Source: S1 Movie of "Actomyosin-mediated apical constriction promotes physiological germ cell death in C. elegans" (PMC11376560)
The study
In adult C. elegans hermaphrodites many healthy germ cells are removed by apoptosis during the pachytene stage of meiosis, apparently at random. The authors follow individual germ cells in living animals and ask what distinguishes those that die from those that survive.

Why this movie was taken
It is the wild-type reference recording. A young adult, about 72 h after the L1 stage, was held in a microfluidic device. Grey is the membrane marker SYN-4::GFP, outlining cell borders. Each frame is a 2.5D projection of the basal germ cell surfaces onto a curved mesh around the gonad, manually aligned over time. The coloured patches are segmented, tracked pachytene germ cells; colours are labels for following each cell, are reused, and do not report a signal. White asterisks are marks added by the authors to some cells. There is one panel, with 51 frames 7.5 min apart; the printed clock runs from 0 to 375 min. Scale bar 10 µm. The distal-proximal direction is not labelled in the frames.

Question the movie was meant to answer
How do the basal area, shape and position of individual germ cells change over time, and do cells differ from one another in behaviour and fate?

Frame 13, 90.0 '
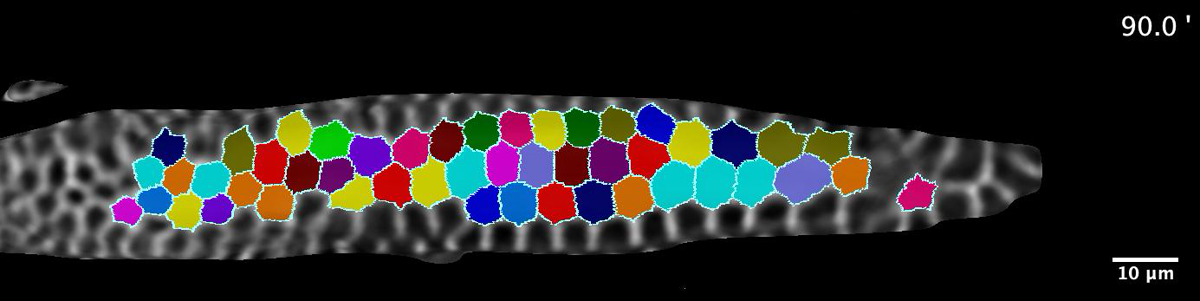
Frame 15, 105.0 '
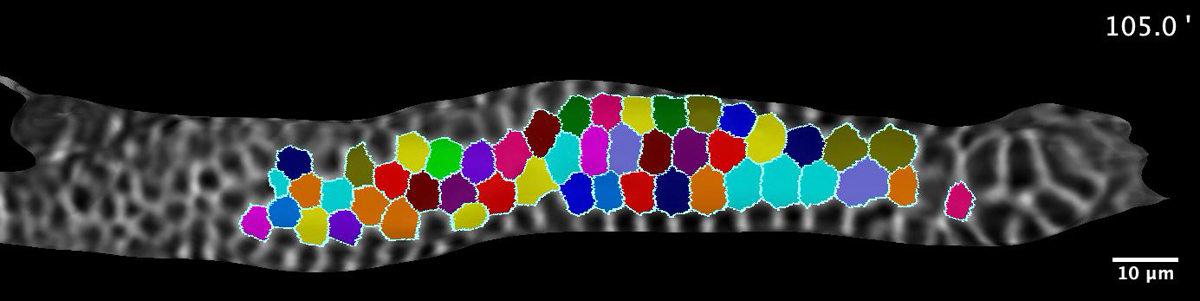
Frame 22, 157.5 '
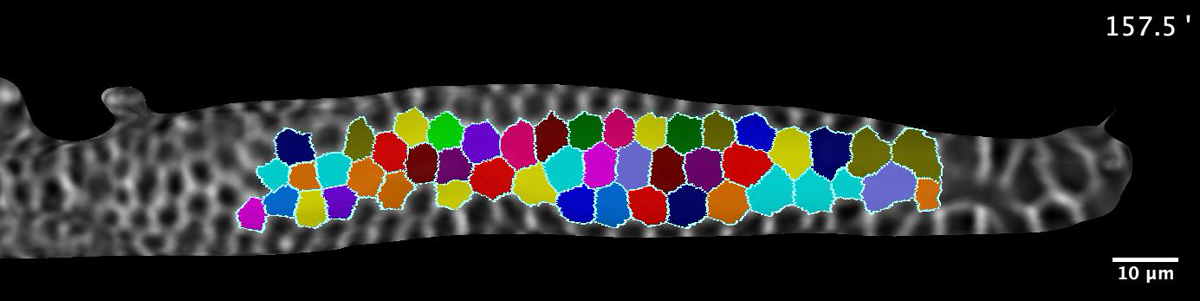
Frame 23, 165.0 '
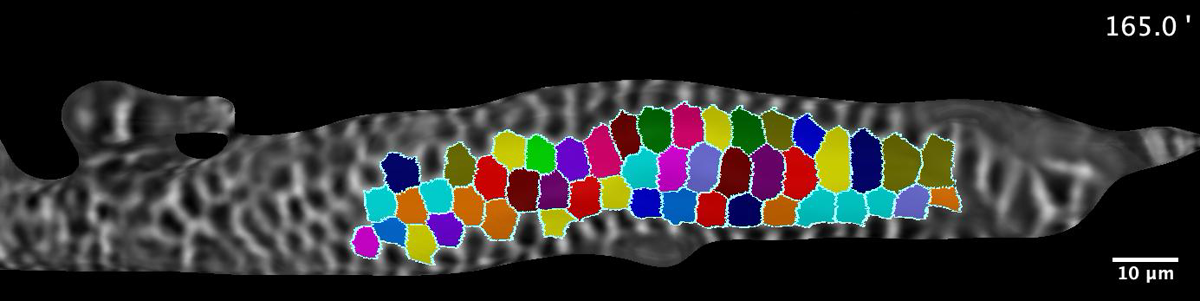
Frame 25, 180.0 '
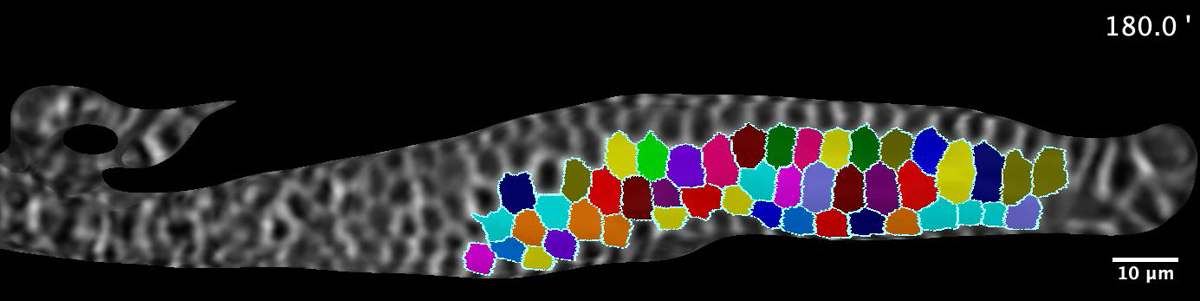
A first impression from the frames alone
Doomed compartments pause at a similar small size, roughly 12-15 µm², before a fast final collapse. Seen (areas from my notes): starred cells start at different sizes, up to about 40 µm², but several stall in a narrow range before vanishing. The first proximal cell holds 14-20 µm², the adjacent pair 12-15 µm², the mid-row cell 9-14 µm² for about 80 min, and the last upper cell 13-14 µm² for two frames. The final drop takes about 1-3 frames. A smooth runaway loss through the bridge would not predict a pause. Established: pachytene nuclei are about 4 µm across, a cross-section near 12-13 µm². Inference: cytoplasm may drain until the compartment is little more than its nucleus, which resists further shrinkage. The last collapse would then be a separate step, such as nuclear condensation, bridge closure or engulfment, and could be where caspase acts.

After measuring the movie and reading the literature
Some dying germ cells stall before they vanish
In one worm, four of seven germ cells that die shrink to about two fifths of their starting outline and then level off for about an hour or more before disappearing, but they do not converge on one common size and only three of the seven show a clear final collapse.

About 60% of meiotic germ cells in an adult worm are removed by apoptosis. They sit in a syncytium and can lose cytoplasm into a shared core through a bridge. The first reader proposed that doomed cells shrink, stall at a common 12-15 µm², about the size of a nucleus, and then collapse quickly.

Two parts of this fail. Late sizes run from 13.6 to 20.3 µm², with a spread (CV 14%) like that of the starting sizes (15%), which meets one of the reader's own refutation criteria. A clear final collapse occurs in 3 of 7 cells; the other four leave the tracking at or near their holding size (paired p=0.15).

The levelling off is real in 4 of 7. I tracked all 50 coloured cells over 51 frames and corrected for foreshortening shared with neighbours. Four starred cells reject exponential decline to zero (dBIC 15-35; simulations give at most about 4) and stay small for about 60-98 min after a 30-60 min fall. However, a gradual approach to a floor fits three of these four about as well as a discrete hold. Two proximal cells fit a smooth decline and the upper cell pauses for only two or three frames. The upper cell then remains near 6 µm² for three frames, so the holding size is no measurement floor.

In the one ced-3(lf) movie, 0 of 57 tracks fall below half their start, against 7 of 7 starred wild-type cells, in line with Fig 2A and S2 Fig. Caspase therefore appears necessary for the deep shrinkage itself, not only for a last step. Two of 41 wild-type cells not seen to die also became small, so small size alone is not a sign of completed death.

The source paper plots means that flatten near 20 µm² and shows bridges shut 30-45 min before a corpse, but I found no description of single-cell pauses. Raiders 2018 describes the biology: two-phase shrinkage, cytoplasm expelled first, nuclear diameter unchanged (3.7-5.6 µm), compaction after closure, and in one example a long small stage before refractility. Those diameters imply 10.8-24.6 µm², which covers all seven levels but is a wide target. The nuclear floor is plausible and largely anticipated, and untested here: no nuclear marker, bridge marker or volume.

What remains is per-cell timing in one animal. Scaling of stopping size with starting size is weak (Spearman 0.71, p=0.07, n=7; 0.40, p=0.6 in the four clear cells). I regard the finding as a single-cell view of a known two-phase process.

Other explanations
1. Bridge closure alone sets the stop (about 15%). FOR: in Fig 1K the mean bridge area reaches zero at about -20 to -30 min while mean basal area in Fig 1G flattens. AGAINST: holds of 60-98 min in 4 cells exceed the reported closed period, and Raiders sees shrinkage finish with the channel open. No bridge marker in S1.
2. Smooth decline to a soft floor, with no discrete pause. Not excluded: fits T4, T5, T32 as well as a hold; T7 and T17 fit plain smooth decline. This is about shape and is compatible with either mechanism.
3. Proportional stop at about 0.43 of starting area (about 5-8% as a distinct mechanism). FOR: 0.39-0.48 in 7 of 7 (the window definition, below about 0.55-0.6 of start, favours such ratios). AGAINST: Spearman 0.71, p=0.07; 0.54-0.94 leaving one out; 0.40, p=0.6 in the four cells with a clear hold. Local nuclear size or fixed foreshortening would give the same.
4. Segmentation or optical floor (about 5%). AGAINST: T24 is recorded at 6 µm² for three frames; outlines were manually corrected.
5. Gonad rotation: real dips in frames 23, 25, 27 across whole rows, but the hold survives neighbour correction.

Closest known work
Nearest: PMC6053125 (Raiders 2018), opened in part. Same: two-phase shrinkage, with cytoplasm loss through the open channel, nuclei unchanged, then compaction after closure; in its S1A example the cell has shrunk by about 15 min and is refractile only by 96 min, i.e. a long small stage. Differs: first phase in minutes; no per-cell area curves or start-versus-stop comparison in the passages read. Left as new: only per-cell timing (30-60 min fall, 60-98 min hold in 4 cells of one animal).
PMC11376560 (source), opened: mean curves and 20 µm² threshold, no per-cell pause.
PMC8548275 (Chartier 2021), opened in part: hydraulic instability drives shrinkage, and some shrinkage persists in ced-3(RNAi), which differs from the ced-3 movie here; no pause found in the passages read.
PMC6053124 (commentary on Raiders): seen in search only, not opened.

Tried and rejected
The first tracker lost cells at large jumps and was replaced. The first ced-3 run returned nothing and was repeated. Common stopping size: rejected, CV 14% vs 15%. Universal final collapse: rejected, 3 of 7, p=0.15. Sharp pause: tested against exponential-to-floor and not separable in 3 of 4 cells. Proportional stop: weakened by leave-one-out and by restriction to clear cells. Tracks 9 and 12 were tested as possible extra deaths: neither shows a clear hold (exp minus hold -28.6 and 0.5). Not possible here: nuclear size, bridge state, 3D volume, corpse timing, a second wild-type movie.

